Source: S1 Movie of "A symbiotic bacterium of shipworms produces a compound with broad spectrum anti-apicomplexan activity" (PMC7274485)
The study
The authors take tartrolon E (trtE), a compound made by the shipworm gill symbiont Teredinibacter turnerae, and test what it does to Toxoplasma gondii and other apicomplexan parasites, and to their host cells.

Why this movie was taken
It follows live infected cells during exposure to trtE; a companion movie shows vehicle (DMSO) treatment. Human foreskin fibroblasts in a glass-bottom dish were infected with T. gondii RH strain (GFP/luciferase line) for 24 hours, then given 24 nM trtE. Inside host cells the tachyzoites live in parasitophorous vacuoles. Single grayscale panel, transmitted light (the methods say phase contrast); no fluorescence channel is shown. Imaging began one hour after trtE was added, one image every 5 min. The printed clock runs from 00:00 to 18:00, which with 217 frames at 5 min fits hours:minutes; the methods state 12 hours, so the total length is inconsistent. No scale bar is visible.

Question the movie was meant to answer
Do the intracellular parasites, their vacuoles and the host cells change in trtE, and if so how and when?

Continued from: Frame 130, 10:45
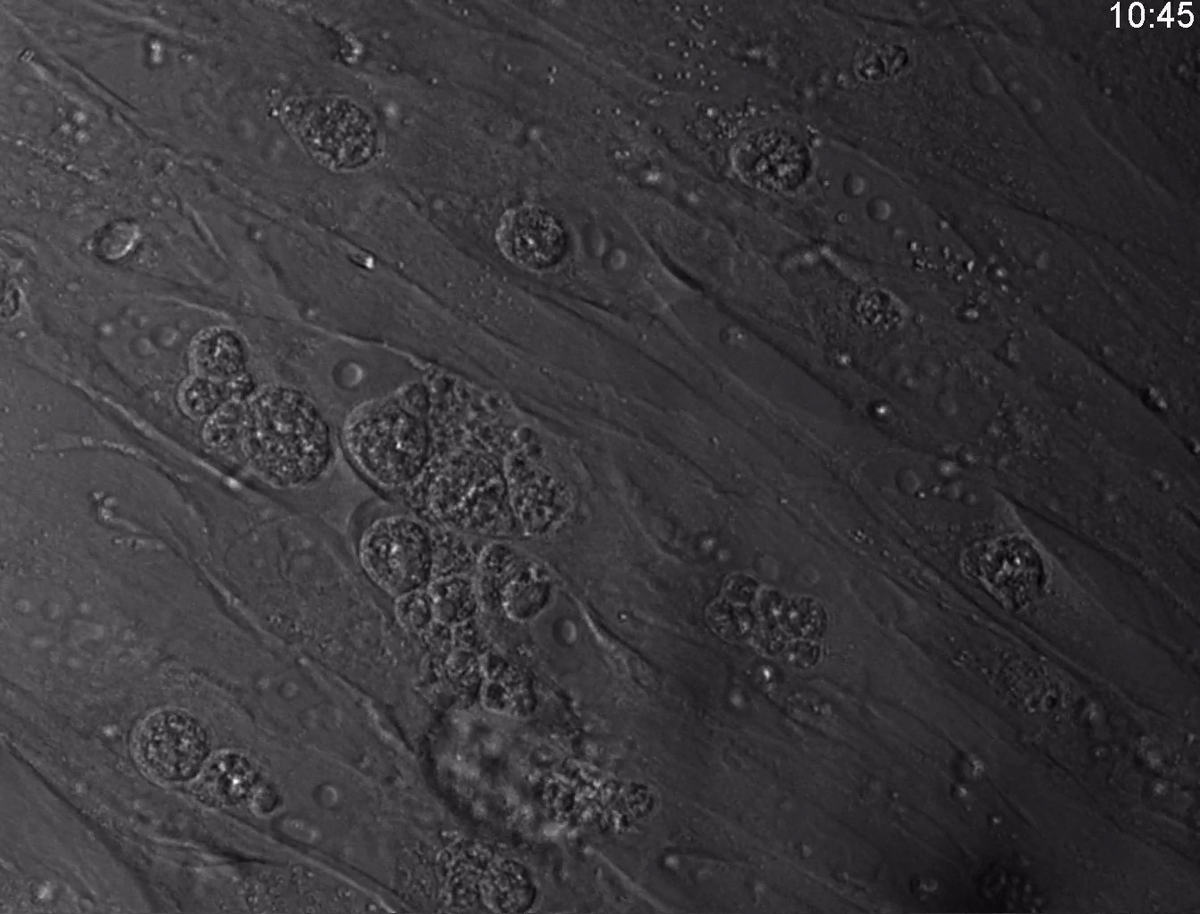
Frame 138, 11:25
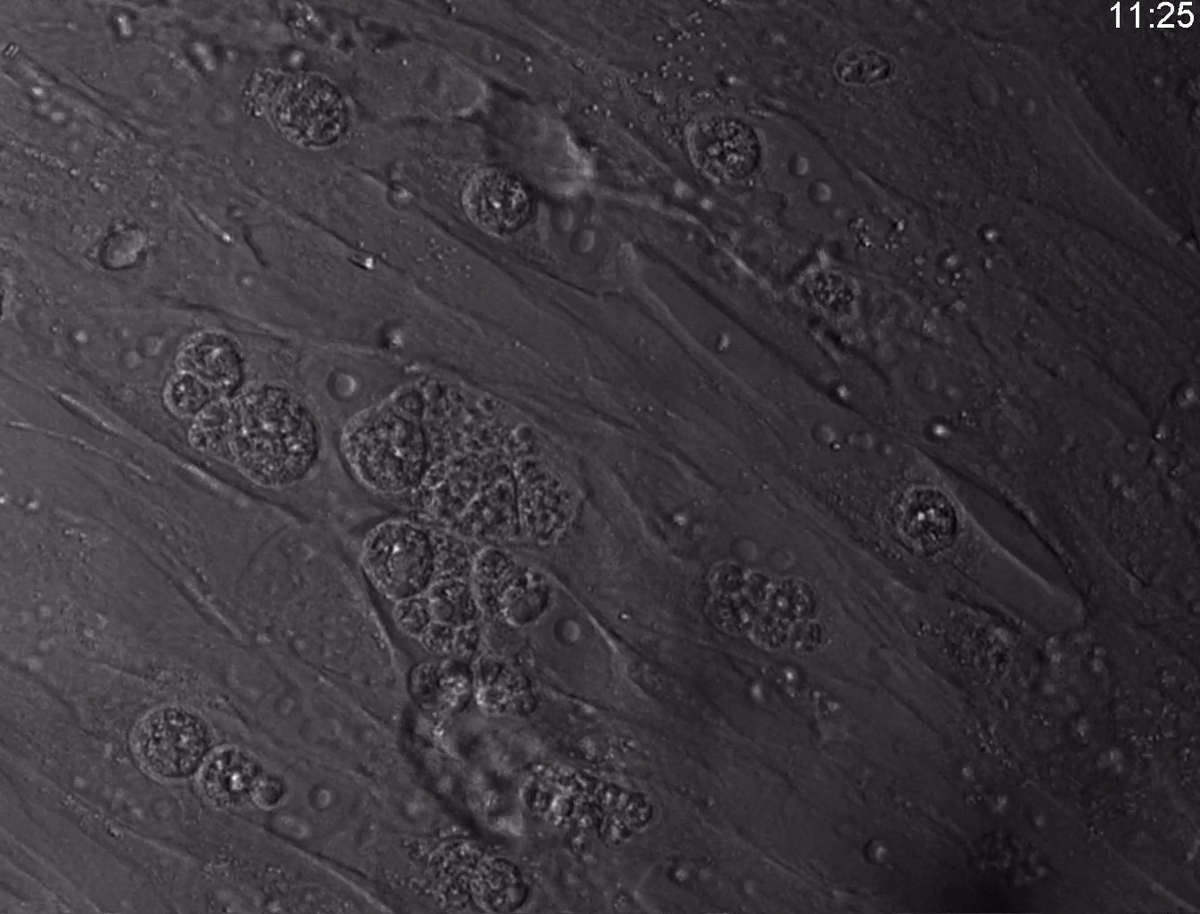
A host fibroblast in the upper part of the sheet is dividing, about twelve hours into trtE. At 11:00 its edges lift between two single vacuoles; by 11:15 it has drawn up into a thick, smooth oval. At 11:20 a cleavage furrow has split it into two rounded daughters, each with a short dense bar facing the furrow, probably the separated chromosomes, and by 11:25 the daughters are flattening. No vacuole is visible in it, so it is probably uninfected. Fibroblasts in the companion vehicle movie divide in the same way, so the host's spindle, chromosome separation and cytokinesis still work in trtE while the parasites nearby stay disordered. This is strong evidence for selectivity.

The dividing cell's retraction tail runs toward a small vacuole whose surroundings crumple as they are pulled the same way. Neighbouring vacuoles shift together toward the upper left, and smooth, sharp-edged spaces widen behind the cells, probably gaps pulled open in the sheet. The far-right vacuole travels farthest, its outline still round and compact.

The parasites change less. In the lower central brood, fragments gather into two rounded packets. The earlier-collapsed cell stays beside them as a blurred, raised body. No brood expands and no crescents emerge.

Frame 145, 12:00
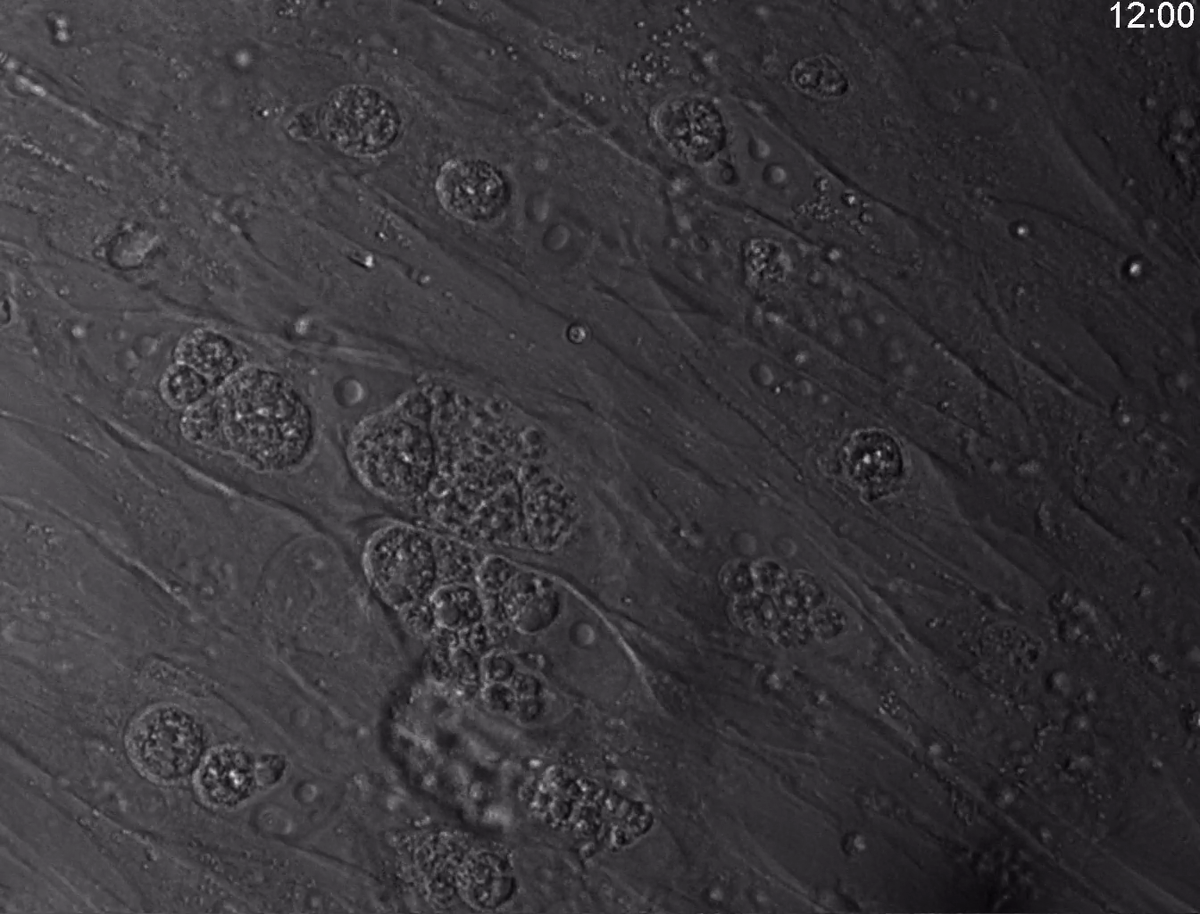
The two daughters of the dividing fibroblast finish spreading, so this host cell completed mitosis in trtE. By 11:30 both have flattened into the sheet, about ten minutes after the furrow appeared, leaving only a faint seam. The crumpling around the small vacuole smooths out, and the nearby sharp-edged spaces close by 12:00, as cells re-cover the area vacated during rounding. The far-right vacuole keeps moving toward the upper left while the upper-left one moves the other way, so individual cells are probably migrating rather than the sheet just recoiling.

The fibroblast that collapsed in the first hours does not recover. Its raised, blurred body, still tethered beside the lower central brood, broadens by 11:40, perhaps turning or swelling as it hangs from its last attachments. In the brood next to it, one parasite packet subdivides into several small spheres, and the brood to its right also shows more separate balls. Their overall size barely changes, which fits breakdown into rounded bodies better than replication, and no egress is visible. The contrast is now sharp: an apparently uninfected host divides while the parasites do not.

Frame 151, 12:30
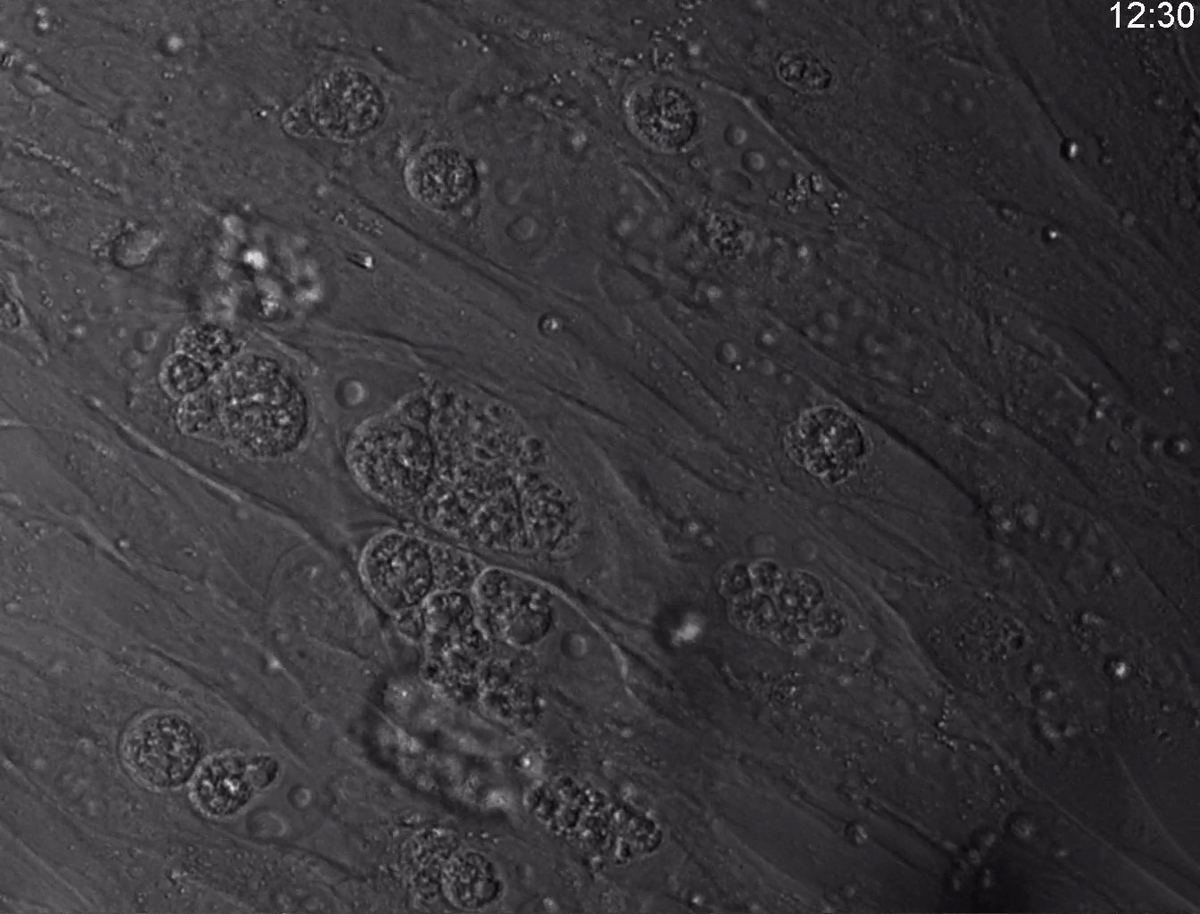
Loose cell material is now drifting over the sheet, while the attached fibroblasts keep migrating. A blurred, lumpy clump first appears beside the left-hand vacuoles at 12:10, jumps past them within five minutes, then slows and sharpens above them by 12:30. It is probably a detached host cell or its debris settling from the medium, perhaps with dead parasites inside. The vacuoles beneath stay intact, so this is neither local lysis nor egress. It came from out of view and is not the early collapsed cell, which is still tethered beside the lower central brood.

In the upper half, single vacuoles and the far-right one move toward the upper left, including the one that had been moving the opposite way, which fits host cells streaming along their neighbours. The far-right vacuole becomes more lobed without enlarging, and a small one near the upper centre loses its clear edge, through breakdown or defocus. The small spheres in the packet against the collapsed cell become coarser and less distinct, consistent with continued parasite disintegration.

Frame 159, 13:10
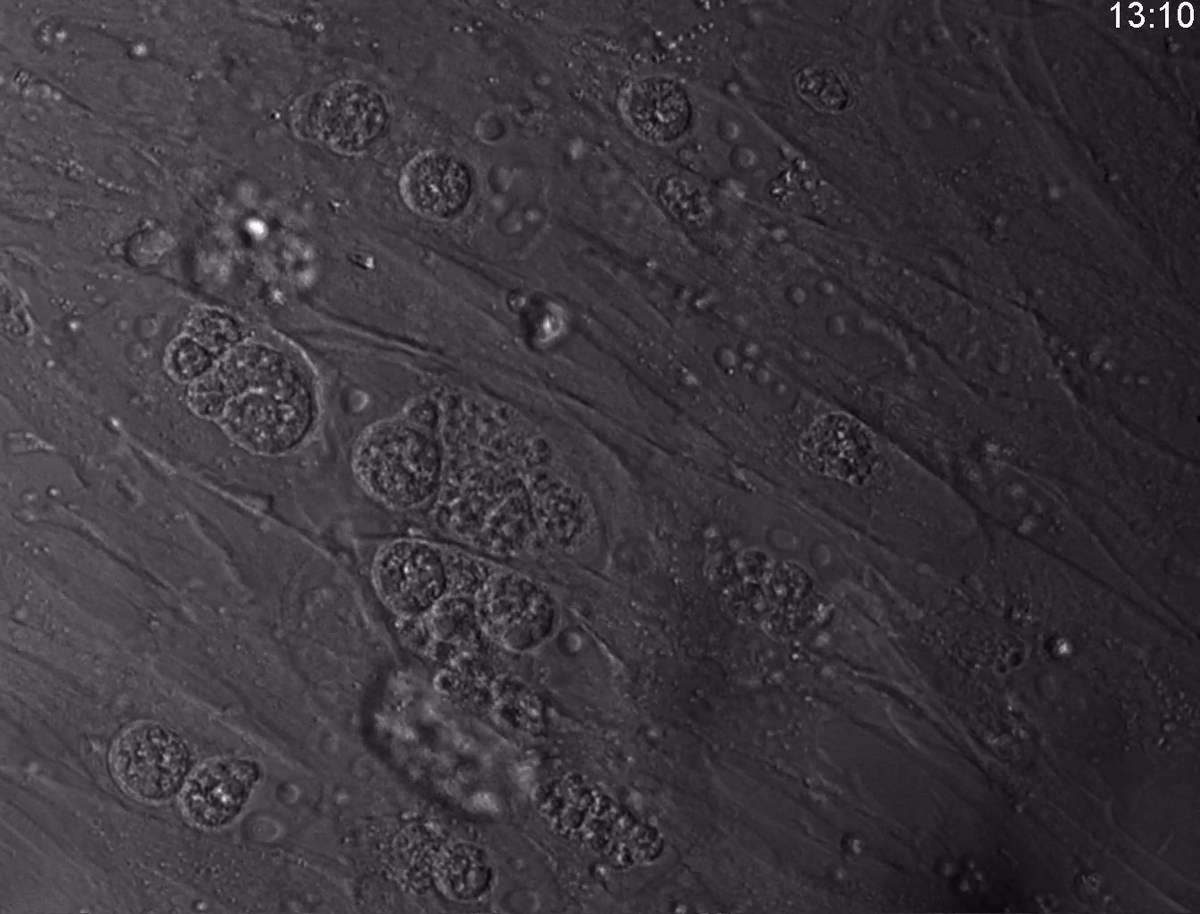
The parasites' broods are sorting further into rounded compartments within hosts that still hold tension. In the left-hand infected fibroblast, the large vacuole becomes smoother and its lobes clearer, while a taut, curved border sharpens around it by 13:05. This is probably the host cell, or a neighbour's edge, drawing tight around the vacuoles. The lower central brood also resolves into rounder compartments, with its lower fragments more distinct. None of these broods visibly expands or releases crescents.

Breakdown looks stronger farther right: the far-right vacuole becomes ragged and nearly stops travelling, and the separate balls of the brood below it blur into coarser granular material, although focus may contribute. The small upper-central vacuole regains its edge, so its earlier fading was probably defocus rather than breakdown.

Loose debris crosses from beside the lower brood to the sheet above the upper central mass by about 12:45, then lingers. Its jumps fit drift and settling, not parasite gliding. The early collapsed cell persists as a raised body without recovering.

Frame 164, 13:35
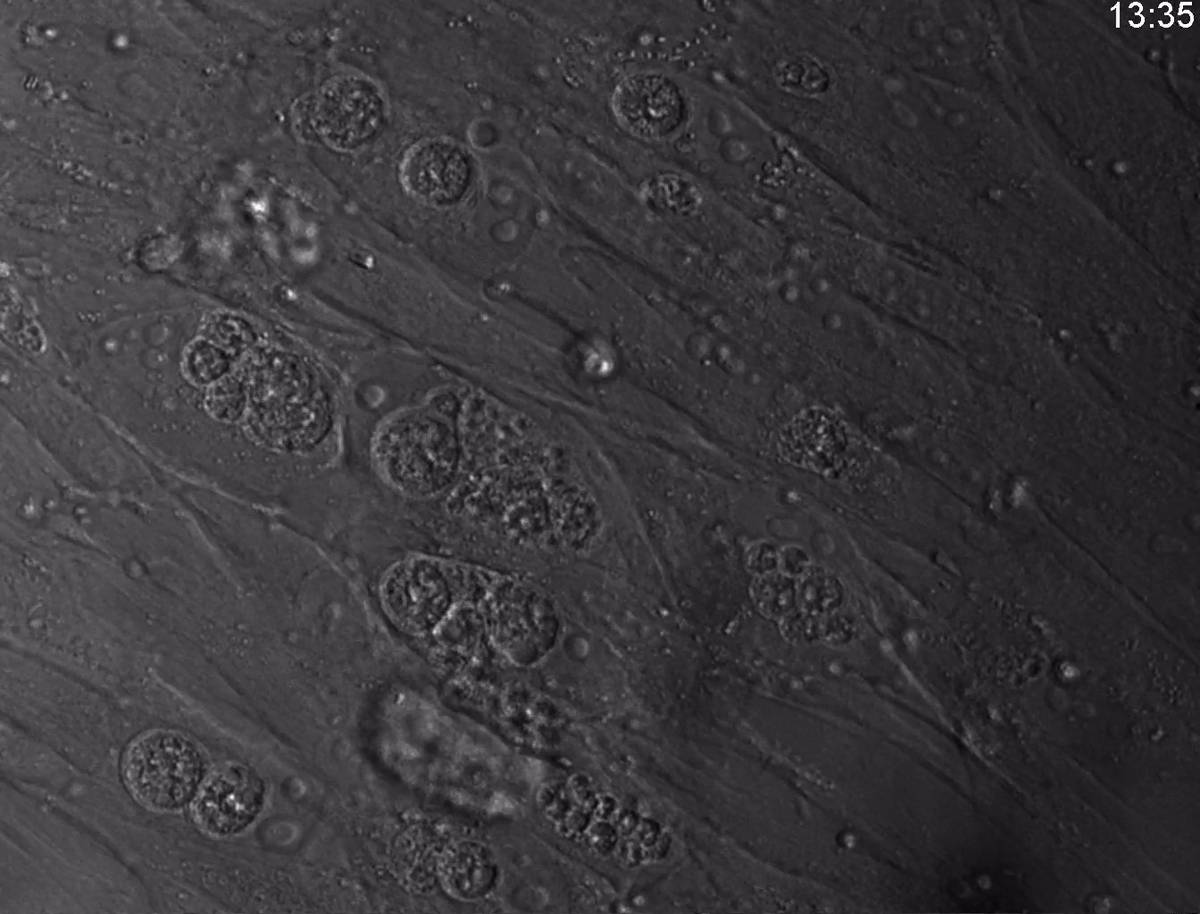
The parasites' vacuoles are being reshaped by their moving hosts while their contents stay disordered. In the left-hand infected fibroblast, the large vacuole keeps its smooth outline until about 13:20, then becomes longer and more irregular. A strip of finely granular cytoplasm opens between it and the curved border. Probably the pull on the vacuole has shifted as the cell or its neighbour moves, with its weakened contents offering little resistance; early leakage is possible, but no parasites disperse.

The brood below the far-right vacuole sharpens into a cluster of separate balls from 13:25, so its earlier blurring was mainly defocus, not loss of those bodies. The brood at the bottom also resolves into discrete spheres. Neither clearly expands, so these are more likely rounded, damaged parasites than new daughters. The far-right vacuole remains ragged, with granules trailing into the host beside it.

Upper vacuoles drift left while the central and lower ones move right, consistent with fibroblasts still streaming past each other. The early collapsed cell stays raised beside the lower central brood.

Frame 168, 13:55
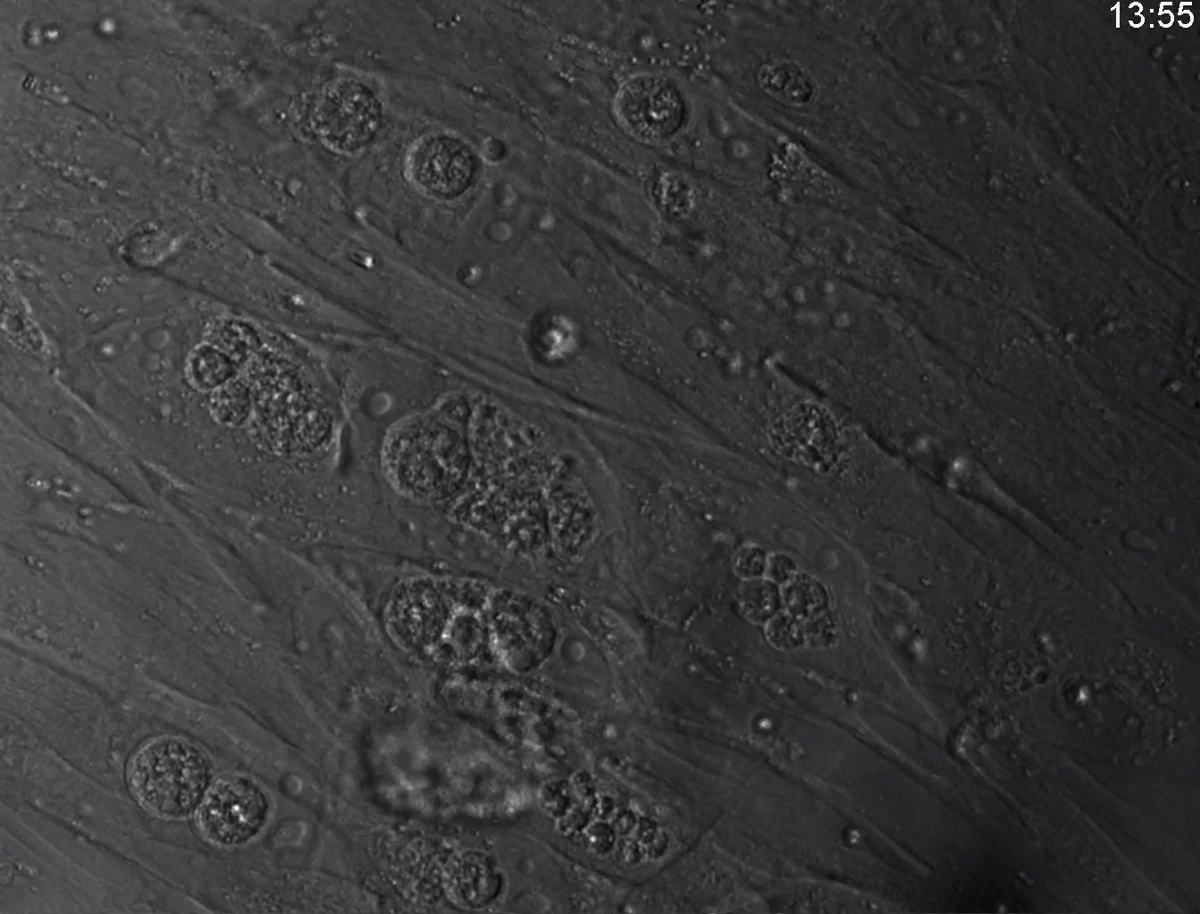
Host fibroblasts are pulling on their edges while the parasites inside them lose structure without growing. To the right of the far-right vacuole, a fibroblast gathers by 13:50 into a thick, sharp-edged spindle with a long tail. A second edge crumples toward the lower right. Both look like cells releasing adhesions and recoiling under actomyosin tension. Neither rounds into an oval or shows a furrow as the dividing fibroblast did, and a pulled edge alone is not evidence of host death.

In the left-hand infected cell, the curved border condenses into a dark ridge while the large vacuole narrows and its outline roughens. The rounded compartment of the upper central brood also loses some of its crisp margin. Softened or collapsing parasite contents probably let host tension deform these vacuoles, although focus may contribute. No crescents disperse.

The small upper-central vacuole turns within its host, and the paired vacuoles at the lower left stay round and unchanged in size. The settled debris leaves between 13:45 and 13:50, exposing intact fibroblasts, which confirms it was only loosely attached.

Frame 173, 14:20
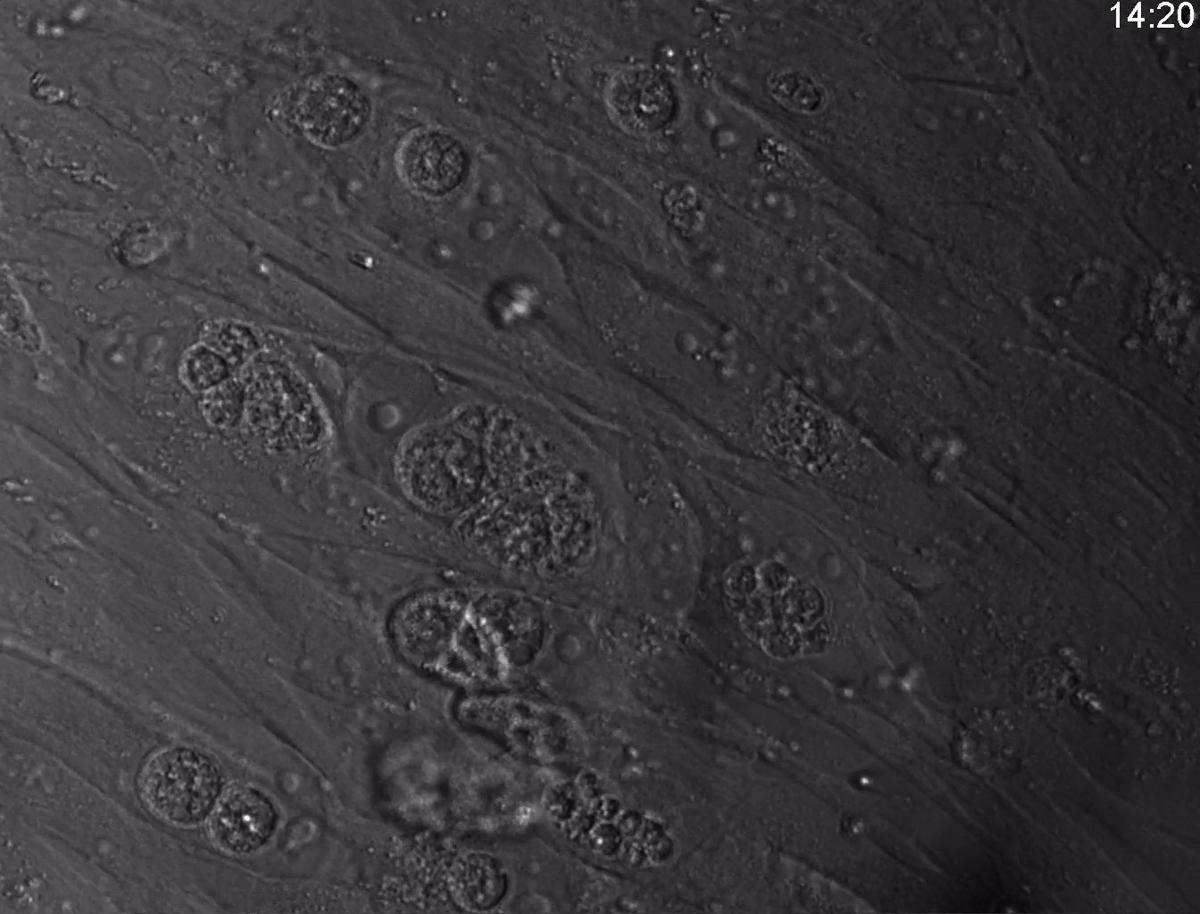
The lower central brood's host is tightening again, and its parasites sort into fewer, rounder compartments. From 14:10 the outer margin turns thick and refractile, and by 14:20 two rounded compartments flank a folded seam, with a sharp border now running onto the fragment below. The brood narrows slightly rather than growing. This is probably the host cell contracting around disrupted vacuoles, though focus may add to the contrast.

The other pulled edges relax. The spindle beside the far-right vacuole and the crumpled edge toward the lower right flatten, and the dark ridge at the left-hand cell disappears, so these contractions were reversible. A granular mass, probably another infected fibroblast's vacuole, enters from the far right.

The far-right vacuole loses more of its outline and its granules spread, which supports disintegration. A small granular cluster moves leftward below the upper central brood; debris or leaked vacuole contents could explain it, but it contains no recognisable crescents.

